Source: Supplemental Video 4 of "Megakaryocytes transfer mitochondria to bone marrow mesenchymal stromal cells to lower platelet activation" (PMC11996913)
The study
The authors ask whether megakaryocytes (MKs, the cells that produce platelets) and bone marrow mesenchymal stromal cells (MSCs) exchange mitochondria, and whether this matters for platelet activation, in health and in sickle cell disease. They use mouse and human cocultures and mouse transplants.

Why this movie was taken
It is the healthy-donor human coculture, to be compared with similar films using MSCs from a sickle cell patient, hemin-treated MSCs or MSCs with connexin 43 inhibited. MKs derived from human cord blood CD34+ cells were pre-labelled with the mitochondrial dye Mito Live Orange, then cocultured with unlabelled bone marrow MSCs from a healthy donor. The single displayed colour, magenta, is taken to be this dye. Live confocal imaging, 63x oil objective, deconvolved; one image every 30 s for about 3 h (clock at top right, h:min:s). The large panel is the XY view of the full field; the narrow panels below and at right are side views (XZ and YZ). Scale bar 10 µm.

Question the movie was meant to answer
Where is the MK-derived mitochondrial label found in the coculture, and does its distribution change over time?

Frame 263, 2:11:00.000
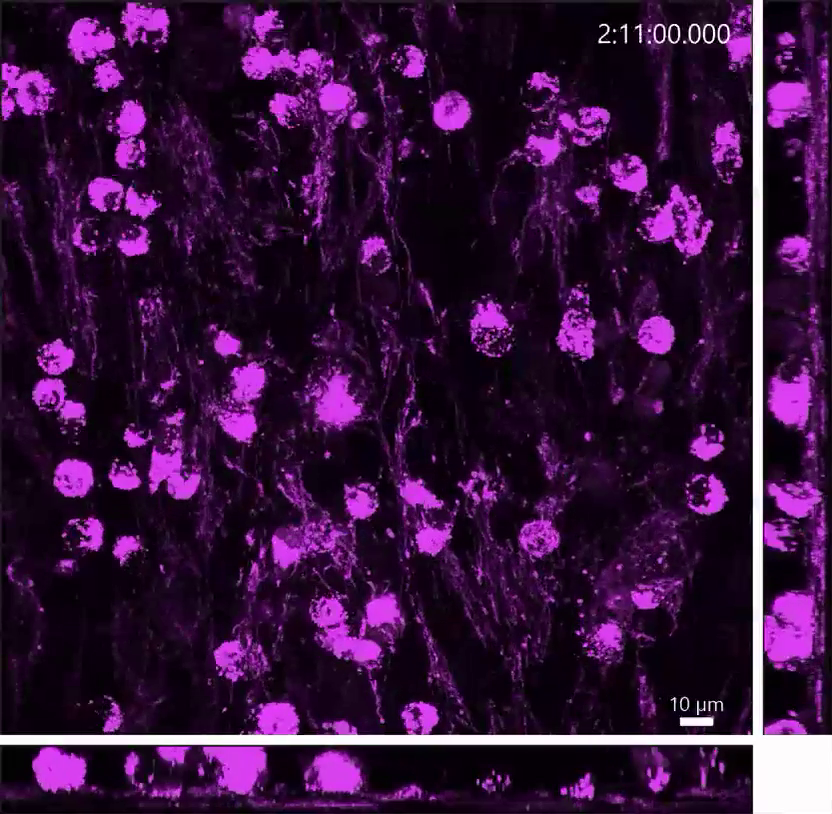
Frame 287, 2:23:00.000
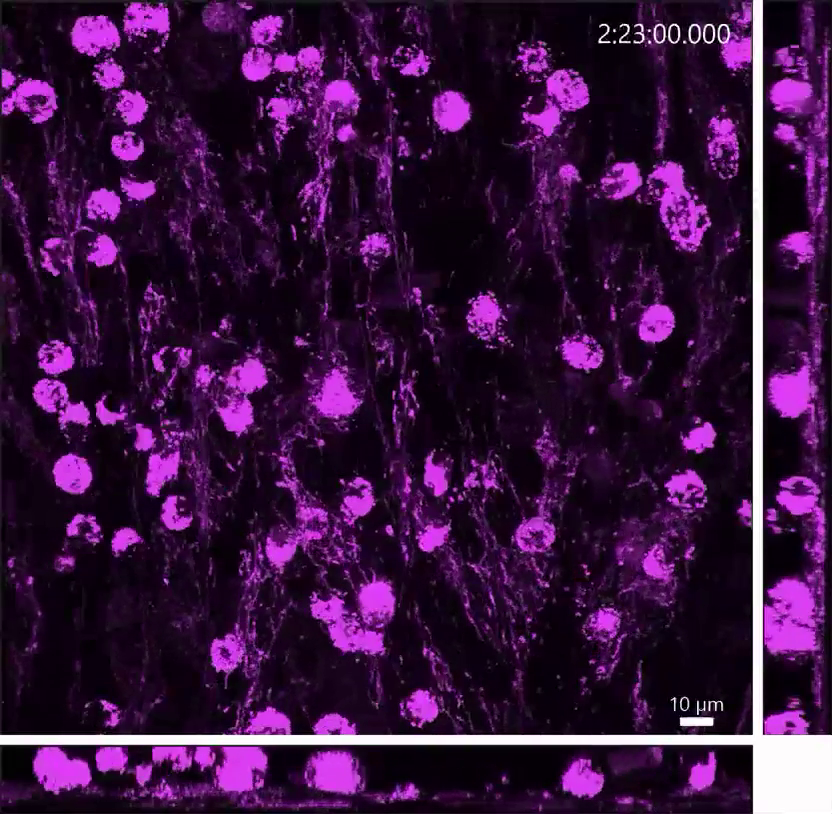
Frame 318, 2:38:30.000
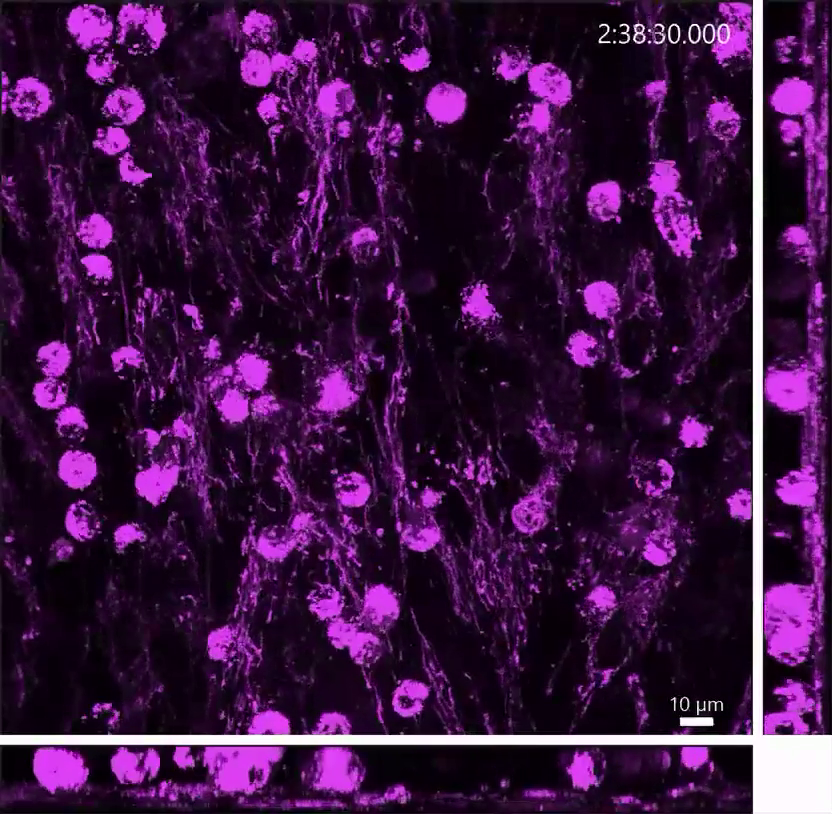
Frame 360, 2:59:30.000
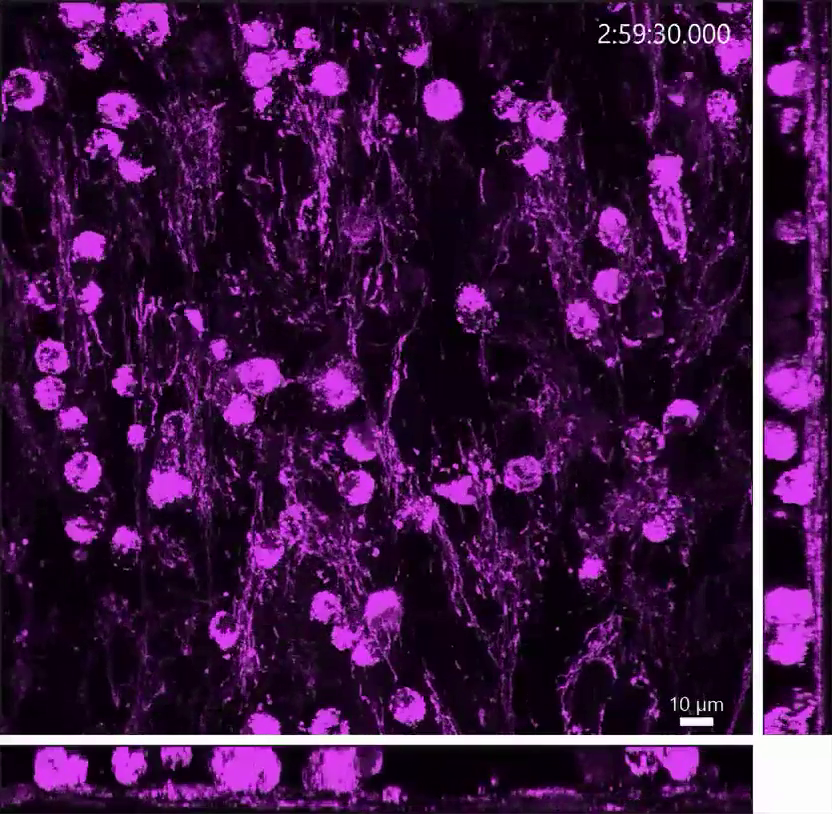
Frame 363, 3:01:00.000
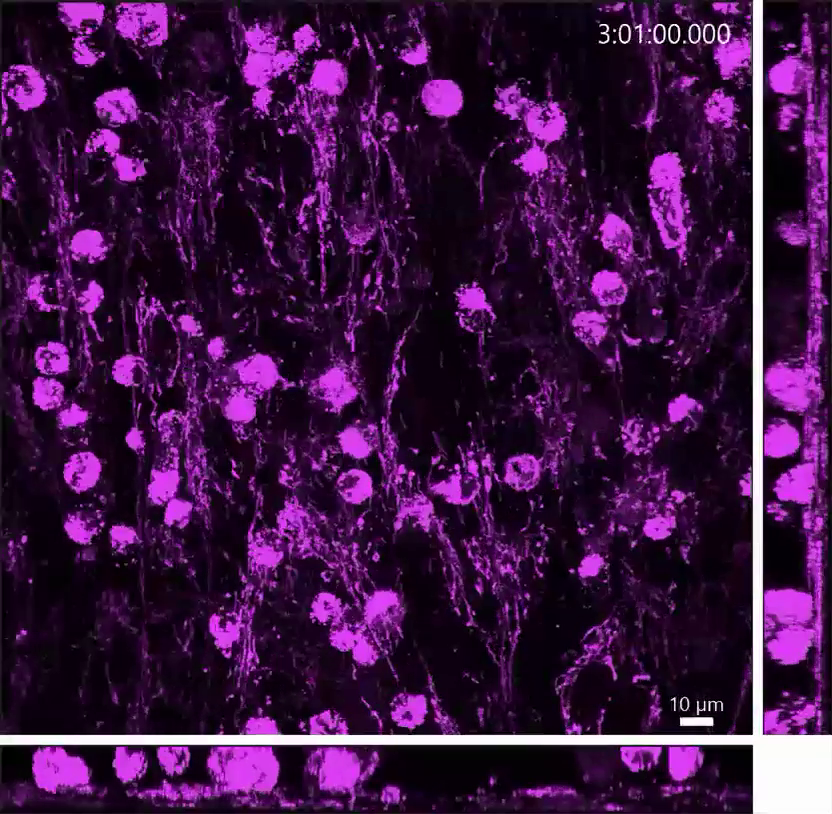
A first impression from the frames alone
A compact donor loses its outline and becomes a tufted granular mass continuous with stromal threads. Seen: this donor is compact and bright around 2:24-2:35. From about 2:38 to 2:50 its lower side becomes thread-like, and by 2:55-3:01 it is a loose speckled mass joined in projection to the strands below and above, while neighbours stay compact. The notes do not describe this. Inference: it may be flattening into the stroma, being engulfed, fusing, breaking up and unloading mitochondria, or simply moving off to uncover a bright stromal region. It is a good place to look for local organelle delivery, but projection alone cannot show continuity.

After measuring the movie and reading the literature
A labelled cell loosens over the stromal layer
One of 31 tracked dye-labelled cells changes within about half an hour from a compact blob to a loose arch of specks overlying labelled stromal threads, but the film cannot show why, and it gives no clear sign that the cell unloads mitochondria locally.

What cannot be tested comes first: this film has no membrane, nuclear or death marker, its side views project slabs that miss this cell, the close-up film crops it out, and bright pixels are clipped. The cause of the event is therefore open.

Megakaryocyte-lineage cells were loaded with a mitochondrial dye and settled on unlabelled marrow stroma. The reader picked one that seemed to dissolve into stromal threads. The change is real, in 1 of 31 tracked donors. It begins as a compact cap beside a dark, nucleus-sized space, becomes a ring around frames 325-335, loosens from about 337-343 and ends as a tufted arch. Solidity falls from 0.85 to 0.68, the largest fall of the 31; circularity and near-saturated area show the second-largest falls. Drift is small. Some neighbours also change shape, so "neighbours stay compact" is too strong.

The cell does not leave in the plane. Its mass shifts upward, uncovering dark ground rather than bright stroma, which argues against the reader's refuting case, though escape in depth is possible. The lower strand was there while the donor was compact. In the last two time bins the lower and upper-left strands gain 2.9 and 6.1 grey levels; six remote regions gain 1.3-7.7. Stroma brightens in 118 of 120 tiles without relation to donor coverage, and a granular patch lit up earlier beside intact donors. None of this supports local unloading. It does not separate dye spread (a published caveat) from organelle transfer; the paper's genetic label supports some real transfer in mouse.

My leading reading, at about 45%, is a cell changing shape or orientation above stroma that gained label separately. Two measurements go against simple flattening: area grows only 15% and radius of gyration ends near its starting value. A fall in summed signal of about 31% from its peak also leaves room for label loss. Engulfment, which marrow stromal cells perform on dying neutrophils and thymocytes, stands at about 18%.

In the sickle-cell film two granular cells also lose their outline, a hand-followed repeat confounded by dimming. The hemin and Gap19 films share one field, show no clear case and count once: 1 of 2 independent fields.

The paper text and figures examined neither describe nor plot this event. It is an undescribed shape change in one cell, not evidence for a new transfer route.

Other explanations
1. Engulfment/efferocytosis of a dying donor by an MSC, ~18%. For: granular break-up over stroma, falling signal late; human marrow MSCs do engulf dying cells (PMC10349065). Against: no void, blebbing or rounding seen; thresholded area not reduced. No death marker, so untested. 
2. Fragmentation/lysis with local unloading, ~12%. For: looser mass, ~31% fall from peak signal, upper-left strand +6.1 grey levels in the last two bins. Against: lower strand only +2.9; six remote controls +1.3 to +7.7, so both target strands lie within the control range; the upper-left strand's main rise (51.6->65.0) came before loosening; the lower strand predates it. 
3. Donor leaves and uncovers bright stroma, ~10%. For: a donor moving left helped reveal the patch near (490,505) earlier. Against: no exit seen; vacated half is dark, 24 grey levels. Departure in z not excluded. 
4. Fusion with an MSC, ~3%: nothing specific; untested. 
5. Artefact of clipping, projection, deconvolution or compression as main cause, ~12%. For: clipping hides internal structure; gradual dimming could by itself expose texture. Against: largest solidity change of 31 cells under the same settings.

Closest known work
Nearest: PMC10349065 (opened): mouse and human marrow MSCs engulf end-stage neutrophils, and mouse MSCs apoptotic thymocytes, leaving voids; here the cargo would be a megakaryocyte-lineage cell, and engulfment is not shown. 
PMC11996913 (source, opened): same film; label entering MSCs reported, donor shape change not. 
PMC10917768 (opened): mitochondrial dyes pass to recipients even from red cells lacking mitochondria, contact-dependently; PMC13030966 (opened): MitoTracker reaches neurons from astrocytes and conditioned medium without mitochondria. Both are a caveat for the stromal label; different dyes and cells. 
Searches on megakaryocyte spreading on stroma and MSC engulfment of megakaryocytes returned no direct match; not exhaustive. 
Left as new: only an undescribed shape change of one cell, of unknown cause.

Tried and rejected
Uncovering of bright stroma: vacated area dark, no exit seen. Local delivery down the strands: changes within the control range. Drift/splice: drift ~3.5-5 px; frame differences show only periodic peaks, no repeated frames. Depth from side panels: slabs miss the target (a first YZ attempt failed because the crop included the white border). Video 3 as closer view: target outside crop. Videos 6 and 7 as separate controls: same field. Video 5 intensity loss: confounded by whole-field dimming. Tracks of the 30 comparison donors were automatic and not checked one by one. No frequency can be given from one event.

